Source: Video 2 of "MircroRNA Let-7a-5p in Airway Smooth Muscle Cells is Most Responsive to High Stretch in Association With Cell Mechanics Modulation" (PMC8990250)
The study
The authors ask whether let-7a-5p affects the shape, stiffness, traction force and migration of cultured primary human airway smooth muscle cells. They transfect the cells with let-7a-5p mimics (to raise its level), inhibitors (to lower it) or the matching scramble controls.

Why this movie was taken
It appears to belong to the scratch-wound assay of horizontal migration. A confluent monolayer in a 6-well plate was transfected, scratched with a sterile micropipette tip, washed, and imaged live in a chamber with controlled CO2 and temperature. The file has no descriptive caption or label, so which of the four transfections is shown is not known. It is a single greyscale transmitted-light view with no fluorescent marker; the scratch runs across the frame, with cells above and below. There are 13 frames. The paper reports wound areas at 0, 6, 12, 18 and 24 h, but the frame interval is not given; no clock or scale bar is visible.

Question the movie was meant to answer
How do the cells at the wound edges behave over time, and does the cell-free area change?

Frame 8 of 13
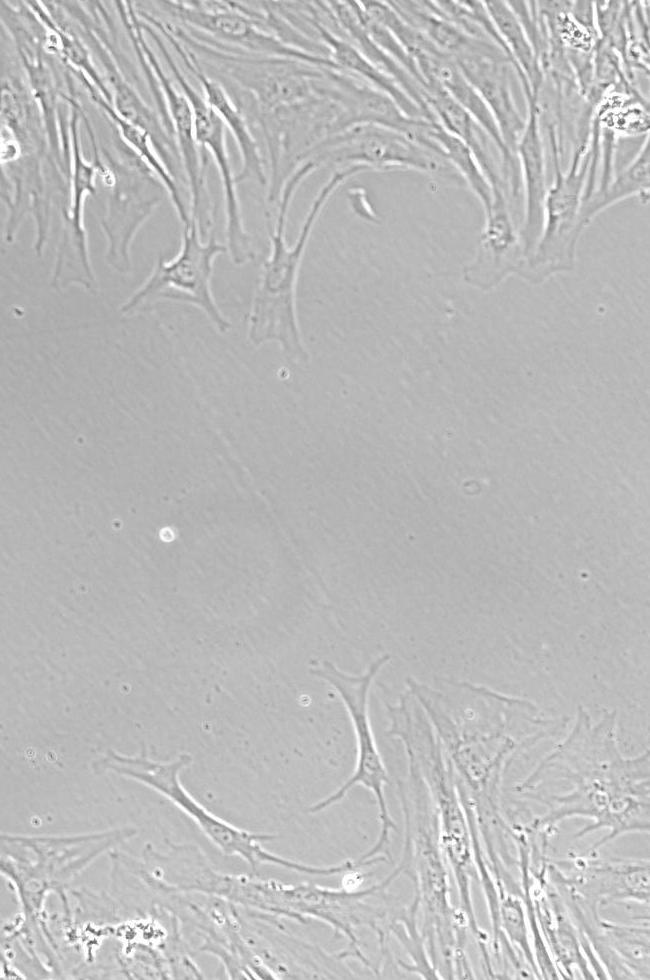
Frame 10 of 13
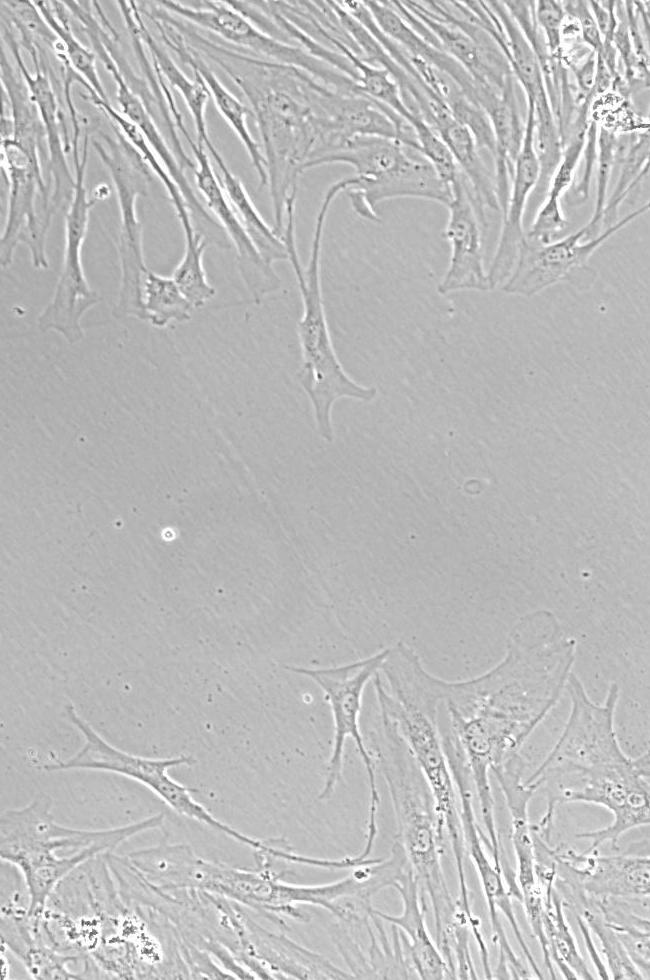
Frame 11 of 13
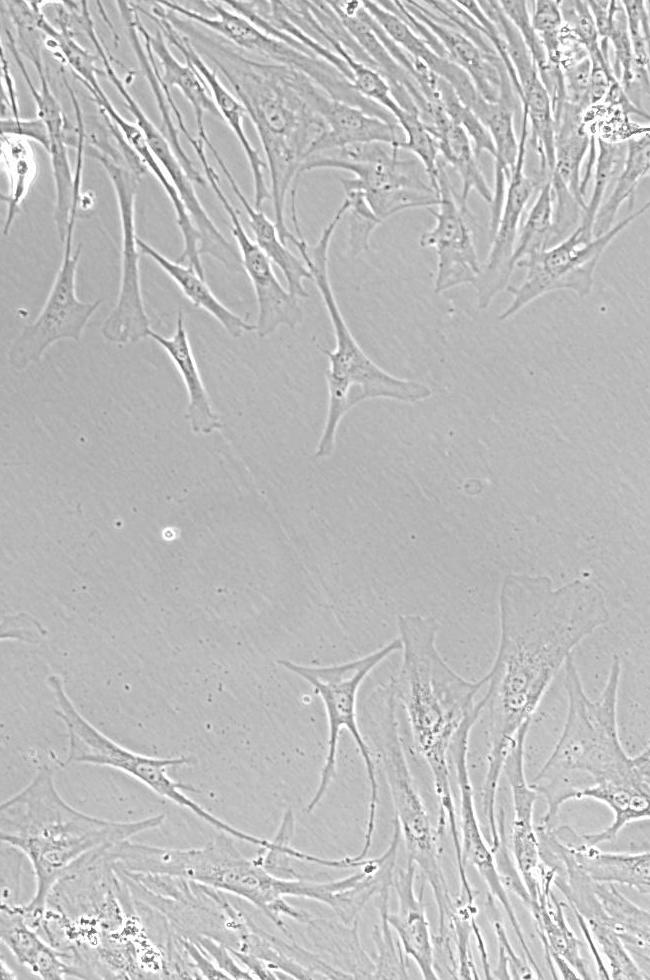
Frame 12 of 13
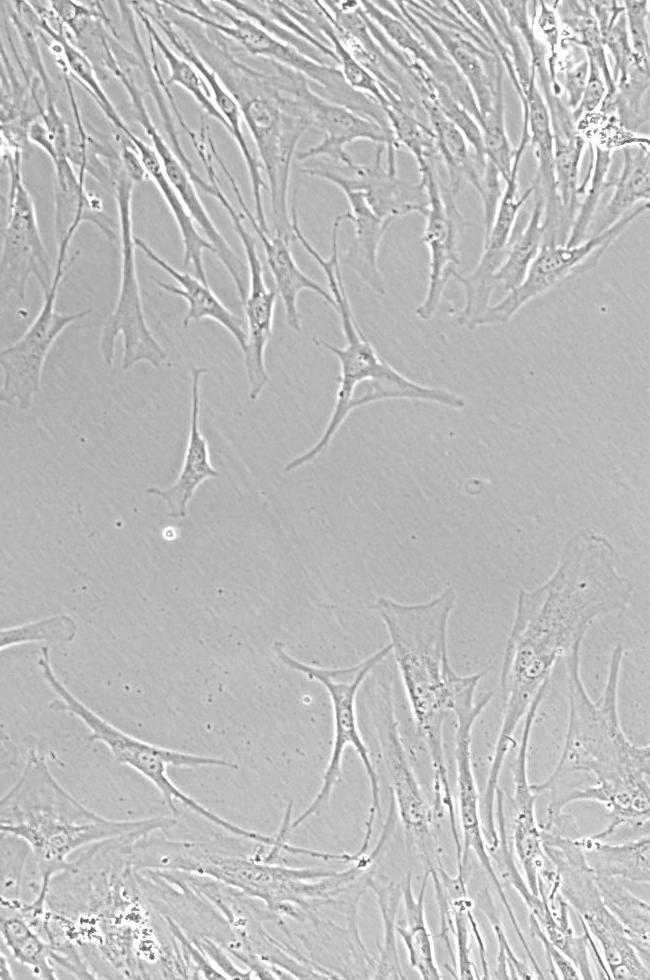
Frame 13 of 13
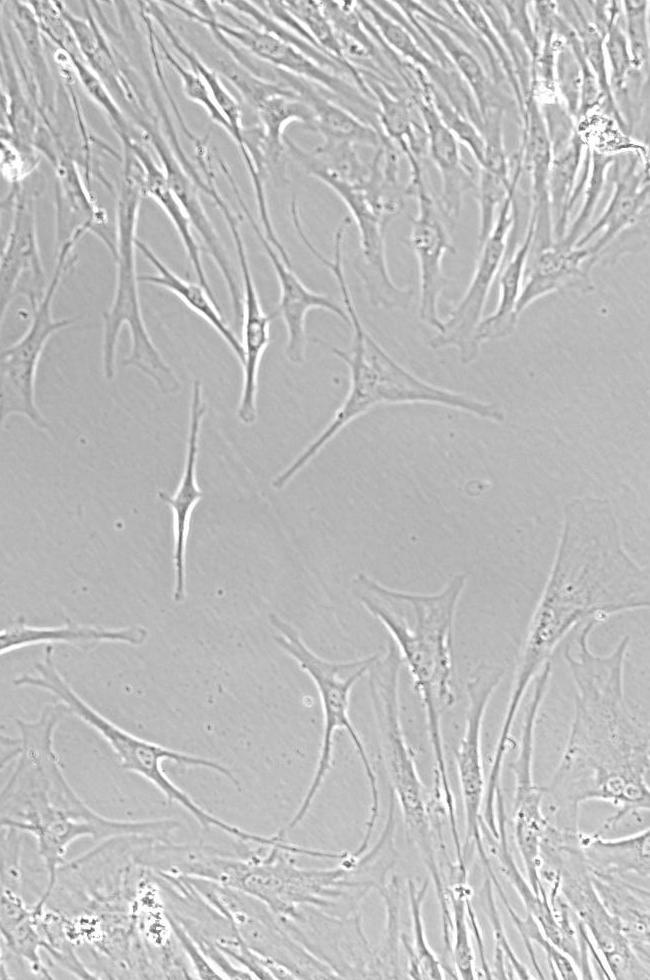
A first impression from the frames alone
Probable sisters take opposite paths: one becomes a detached migrant, the other stays in the margin. Seen: one daughter leaves every visible contact by frame 12 and advances by almost one cell length. Its sister stays wedged among neighbours, with several arms and little gain. Inference: mitotic loss of old adhesions may free the cell facing empty substrate, so division could produce detached migrants as well as add cells. Unequal inheritance of adhesions, polarity or transfected RNA is another explanation. One pair cannot separate these from position.

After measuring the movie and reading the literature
After division, one sister leaves the wound edge
In one scratch-wound movie a smooth muscle cell at the wound edge probably divided, after which one of the two small cells crawled off alone into the gap and the other hardly moved; it is one pair, so the movie cannot say whether division or simple position caused it.

The cause cannot be tested here: it needs many traced front divisions set against undivided front cells with the same number of neighbours, and adhesion labels. What follows is one pair in one movie.

At the upper wound front of Video2 one large triangular cell with a single nucleus occupies frame 9. In frame 10 its long arms are gone and two small ruffling cells abut in its footprint. That is how cells usually look just after cytokinesis, so sisterhood is likely, though no rounded stage was caught. By frame 11 one cell points into the gap, still touching a neighbour, and the other lies between two neighbours. By frame 13 the first nucleus has moved about 200 px, close to that cell's length of about 215 px, and the sister's about 10-15 px. At mask thresholds that correctly call frame 11 attached, the migrant is isolated in 8 of 8 settings in frames 12 and 13, with gaps of 6-33 px. Drift is below 2 px per frame. The observation stands, although fine fibres may remain and the frame 10 to 11 link is inferred.

Is division needed? Three front cells with no visible division, one in Video1 and two in Video4, also crawl ahead of the margin singly. But none is shown to lose all contact. The Video1 cell fails the isolation test in 8 of 8 settings, and a lamella meets its edge; the first Video4 cell is isolated in few settings, and arms of neighbours reach the second. This went against my first reading, so I claim only that moving ahead does not need division; whether full detachment does is open. On the other side, one probable doublet in Video3 gives no daughter that can be shown to detach, and other candidate divisions could not be traced.

I favour position: one daughter respread towards open substrate, the other between neighbours. Mitotic adhesion loss remains a fair rival. Unequal inheritance cannot be tested with one grey channel, and the transfection shown is unknown.

The source paper reports wound distance, transwell counts and cell shape, and no sister behaviour in the parts I read; Supplementary Figure S5 was unavailable. The same form is known in neural crest, where a dividing leader gives a leading distal and a lagging proximal daughter; keratinocyte and gut sisters also differ. New here is only the cell type, the wound setting and the loss of visible contact, in one pair.

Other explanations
1) Mitotic loss of old adhesions and arms freed the outer daughter (about 25%). For: the mother's long arms are gone in one frame and the migrant is free two frames later; the one confirmed free cell is a daughter; mitotic loss of matrix adhesion is known (abstracts). Against: n = 1; the Video3 frame-8 pair does not visibly detach; the migrant still holds a neighbour in frame 11; the abstract of PMC10104879 says that mitotic cells strengthen adhesion to neighbours. Untested. 2) Unequal inheritance of organelles, polarity or transfected RNA (about 5%). For: such divisions occur in other cells. Against: nothing here; untestable in one grey channel. 3) Not sisters: two neighbours ruffled in place or a rear cell moved in (about 10%). For: no rounded stage is caught, and frames are far apart. Against: one large cell is replaced by two small ruffling cells in its footprint, and the mother is not found elsewhere. 4) Drift or repeated frames: rejected. The remaining few per cent is for causes not listed.

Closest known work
Nearest, PMC9214262 (opened, passages): zebrafish trunk neural crest leaders divide across the direction of movement; the distal daughter keeps leader identity and moves faster and more directionally, the proximal one becomes a follower. Same: the outer daughter advances and its sister lags. Differs: in vivo chain, unequal daughter sizes, tracked divisions, no scratch margin. What is left as new is only the cell type and setting, and the daughter's loss of visible contact, in one pair. PMC6131553 (opened, passages): keratinocyte front and rear daughters inherit different lysosome and PML body loads, and lysosome-rich cells are more motile; epithelial, no wound. PMC5702049 (opened, passages): 30% of gut organoid sisters separate after cytokinesis, one staying near its birthplace and one displaced, with asymmetric tethering; a crypt epithelium, not a wound. PMC10104879 (abstract in a check only, not opened): mitotic integrins reduce matrix adhesion and strengthen adhesion to adjacent cells. No title or abstract found follows sister smooth muscle cells at a scratch edge.

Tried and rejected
Registration and frame differences, for drift and repeated frames: neither explains the event. My first reading, that an undivided Video1 cell detaches cleanly, failed the same isolation test that the migrant passes and is withdrawn; two Video4 cells do not settle it either. Because the first reader's refutation test was 'undivided cells detach as often', it is not met and not excluded. Island search on all four movies finds the migrant in main frames 12-13; its empty lists for Videos 1 and 3 at two thresholds are weak evidence of absence, and Video4 is noisy from debris. Mother and daughter areas could not be measured in frames 9-11, since the cells merge with neighbours, so equal size was not tested. A bright compact cell in main frame 9 near (212,130) may be a second division whose products stay attached, but the lineage is unsure. Progeny of candidates in Video4 frames 6-7 and Video3 frame 9 could not be linked. Absence of a division for the undivided cells is by eye and only over the frames named; an earlier division is not excluded. Literature searches gave only related systems.

